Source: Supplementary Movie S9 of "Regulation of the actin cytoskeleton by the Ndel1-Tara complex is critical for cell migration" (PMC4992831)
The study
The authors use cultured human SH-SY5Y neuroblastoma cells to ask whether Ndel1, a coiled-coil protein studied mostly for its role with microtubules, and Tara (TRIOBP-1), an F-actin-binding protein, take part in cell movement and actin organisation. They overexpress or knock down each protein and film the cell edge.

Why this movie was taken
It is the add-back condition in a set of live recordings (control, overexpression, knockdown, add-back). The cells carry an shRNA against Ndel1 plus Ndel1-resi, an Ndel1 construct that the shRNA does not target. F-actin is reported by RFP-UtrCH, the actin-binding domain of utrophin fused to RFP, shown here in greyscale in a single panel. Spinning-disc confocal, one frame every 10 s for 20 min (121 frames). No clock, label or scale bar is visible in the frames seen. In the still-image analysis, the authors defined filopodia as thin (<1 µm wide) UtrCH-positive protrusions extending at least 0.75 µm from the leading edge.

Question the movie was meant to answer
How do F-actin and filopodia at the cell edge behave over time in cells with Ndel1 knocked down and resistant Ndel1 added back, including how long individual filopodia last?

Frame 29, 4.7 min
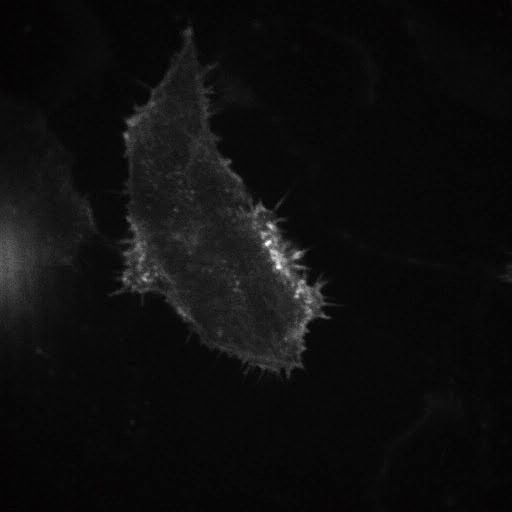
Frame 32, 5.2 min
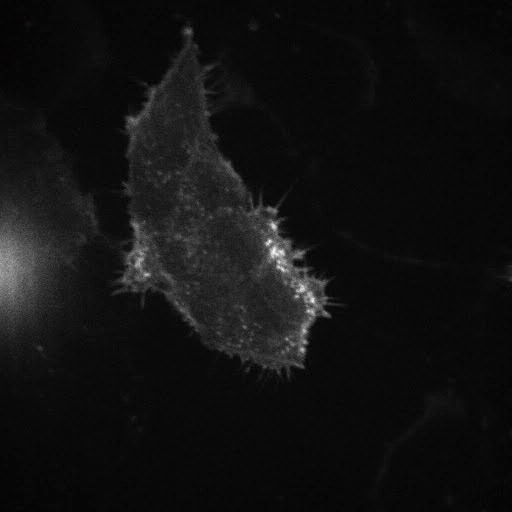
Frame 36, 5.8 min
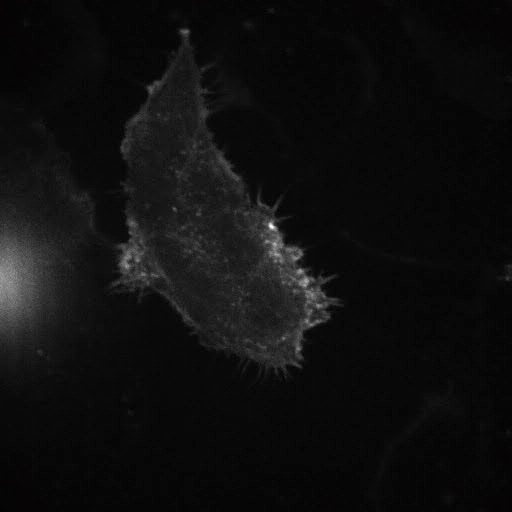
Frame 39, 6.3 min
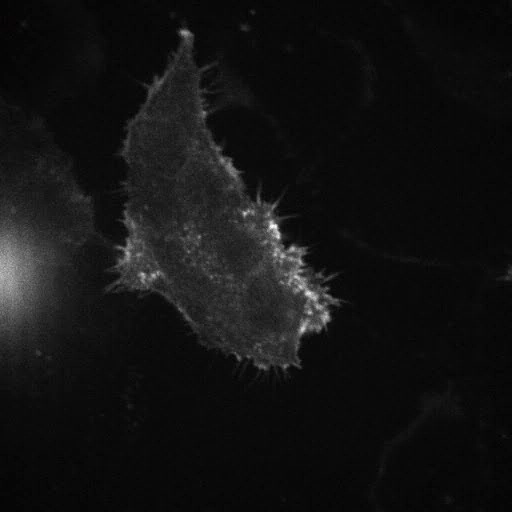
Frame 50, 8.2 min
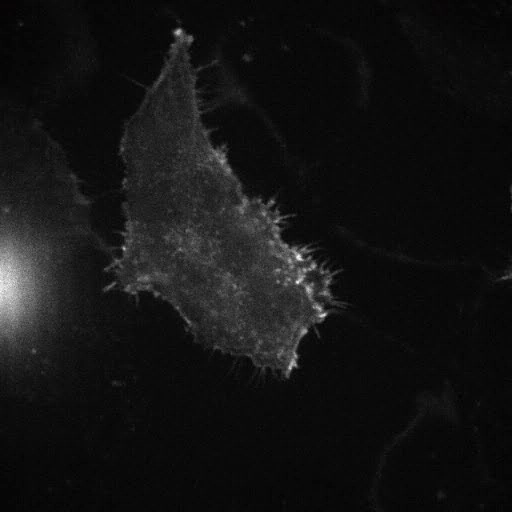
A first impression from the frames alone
A thin horizontal process bridges to the neighbour and may last about six minutes, twice the longest lifetime in the notes. Seen: from about 4.7 min a faint straight process projects from this flank at nearly the same height in successive sheets (5.0, 5.7-5.8, 6.2 min). From about 6.8 min it appears to reach a corner of the neighbour, and it is still recognisable at 9.0, 9.8 and 10.8 min. By 11.3 min only a stub remains on the neighbour side. The notes give about three minutes as the upper limit and do not describe this bridge. Established: contact and adhesion can stabilise filopodia. Inference: free filopodia and filopodia touching a neighbour may form two lifetime classes, so a pooled lifetime for knockdown or add-back cells would depend on how many neighbours each cell touches. The process could also belong to the neighbour or be several successive shafts.

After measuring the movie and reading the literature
Thin bridge between two cells lasts seven minutes
In one movie, one finger-like actin process spans the gap between two neuroblastoma cells for about seven minutes, close to the average filopodium lifetime the authors plot; whether touching a neighbour lengthens such lifetimes could not be settled.

First, what could not be shown. The reader's idea needs contact scored for each filopodium, a free comparison set, the same count in control and knockdown movies, and two colours to assign ownership. Only a coarse version of the first two was possible, in one cell, and it came out mixed.

The process itself is real: one bridge, in one movie. At full frame rate a single line crosses the gap at almost constant height. Its mid-gap contrast is above that of empty gap in every frame from 26 to 64 and fades over frames 65-66, a span of about 6.7 min. A weaker stub is on the target cell from the first frame. The neighbour's curved arm approaches it at frames 7-9 and again at 22-26, after which the line is continuous. At the end the target-side half goes first and a stub stays on the neighbour until about frame 72. I infer a target filopodium joined by one from the neighbour. A second root near the target end and dips at frames 47-52 leave room for shaft replacement, and rising focus may help hide the target end.

The duration is not unusual. The three-minute ceiling in the notes is wrong: Fig. S5A c plots mean lifetimes of about 335 s for add-back and 300 s for control.

Does contact matter? The lower edge, with no visible cell beyond it, has 6 of 39 tracks of at least 37 frames; three arcs facing dim cells have 6 of 56. Taken alone, this argues against a contact class. But over all other edge the figure is 12 of 245, and with stricter linking 7 of 277 against 5 of 64 for contact arcs. Those counts lean towards longer lifetimes at contacts, though they rest on five or six tracks, and the arcs also differ in ruffling and density. Several of the most conspicuous long, isolated filopodia do point at dim cells. Scrambled positions give no track over 17 frames in this movie, but dense filopodia can be mis-linked and unlabelled cells are invisible. I therefore leave the contact effect undecided and think two separate classes unlikely here.

No similar bridge was seen in 4 other movies, in sampled frames only.

Filopodia meeting and being stabilised by adhesion proteins are known in hippocampal neurons, and lifetime classes in neuroblastoma N1E-115 cells and fly growth cones. The source passages and figures I read do not mention this bridge. What is left as new is one more clear example in another cell type.

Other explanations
1) Contact lengthens lifetime or makes a separate class. For: pooled counts above; conspicuous isolated tracks face dim cells (upper right 45-67 frames, upper left 64, bridge 80); stabilisation at contacts known elsewhere. Against: the lower edge has tracks of 63-65 frames at 5 px (62 at 3.5 px) and short tracks are common in contact arcs too (medians 5.5-11 frames); no bimodality was tested. Likelihood 0.3 for some lengthening here, 0.1 for two separate classes. 2) Several successive shafts. For: second root, dips at frames 47-52. Against: mid-gap signal never reaches null in frames 26-64. 0.12. 3) Wholly the neighbour's process. For: the remnant stays with the neighbour. Against: the stub is on the target side from frame 1 and at frames 12-22 with nothing across the gap. 0.1. 4) Retraction fibre or open nanotube. For: thin and straight. Against: the two edges did not withdraw from contact there to lay it down; cytoplasmic continuity is untestable. 0.08. 5) The end is partly focus loss. For: focus rises into the cell later. Against: the neighbour's stub stays sharp at frames 68-70. 0.35 as a contributor.

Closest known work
Nearest: PMC3788765 (opened in passages): live hippocampal dendritic filopodia meet other filopodia transiently, stabilised by ZO-1 with nectin and cadherin. Same: filopodium-to-filopodium contact. Differs: neurons and known adhesion proteins; here SH-SY5Y and no adhesion marker. Left as new: only one more instance in another cell type. PMC4992831 (source, opened): mean lifetimes about 5-6 min; bridge and contact status not treated in passages read. PMC3012734 (opened in passages): N1E-115 neuroblastoma, non-aligned filopodia cycling in 5-10 min and aligned ones lasting hours; classes set by substrate. PMC4728134 (opened in passages): fly R7 growth cones, transient (<8 min) and stable (>60 min) filopodia. PMC7862658 (opened in passages): N-cadherin along interdigitating filopodial bridges of fly myotubes; matrix adhesions last longer at free edges than at cell contacts. PMC5180355 (opened in passages): filopodia versus nanotubes in CAD cells; the distinguishing tests cannot be run here. PMC6450976 (abstract only): nanotubes in SH-SY5Y.

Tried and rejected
Per-frame percentile contrast was too noisy. A perimeter kymograph had start-point jumps, so peaks were tracked in image coordinates. Position scrambling gave a longest chance track of 17 frames here and 18, 23 and 15 in S1, S8 and S7. The tracker samples 6-9 px outside the edge, so regrowth at the same base or a swap between dense shafts would count as one track; tracks are also cut at the film start and at frame 80 or 85. The longest control track (73 frames) lies at the edge of the analysis mask and is not relied on. The upper-left filopodium first looked free but points at a dim cell, so it was moved to contact. My first draft compared only the lower edge with the contact arcs; pooling all arcs weakened that argument and I narrowed the verdict.

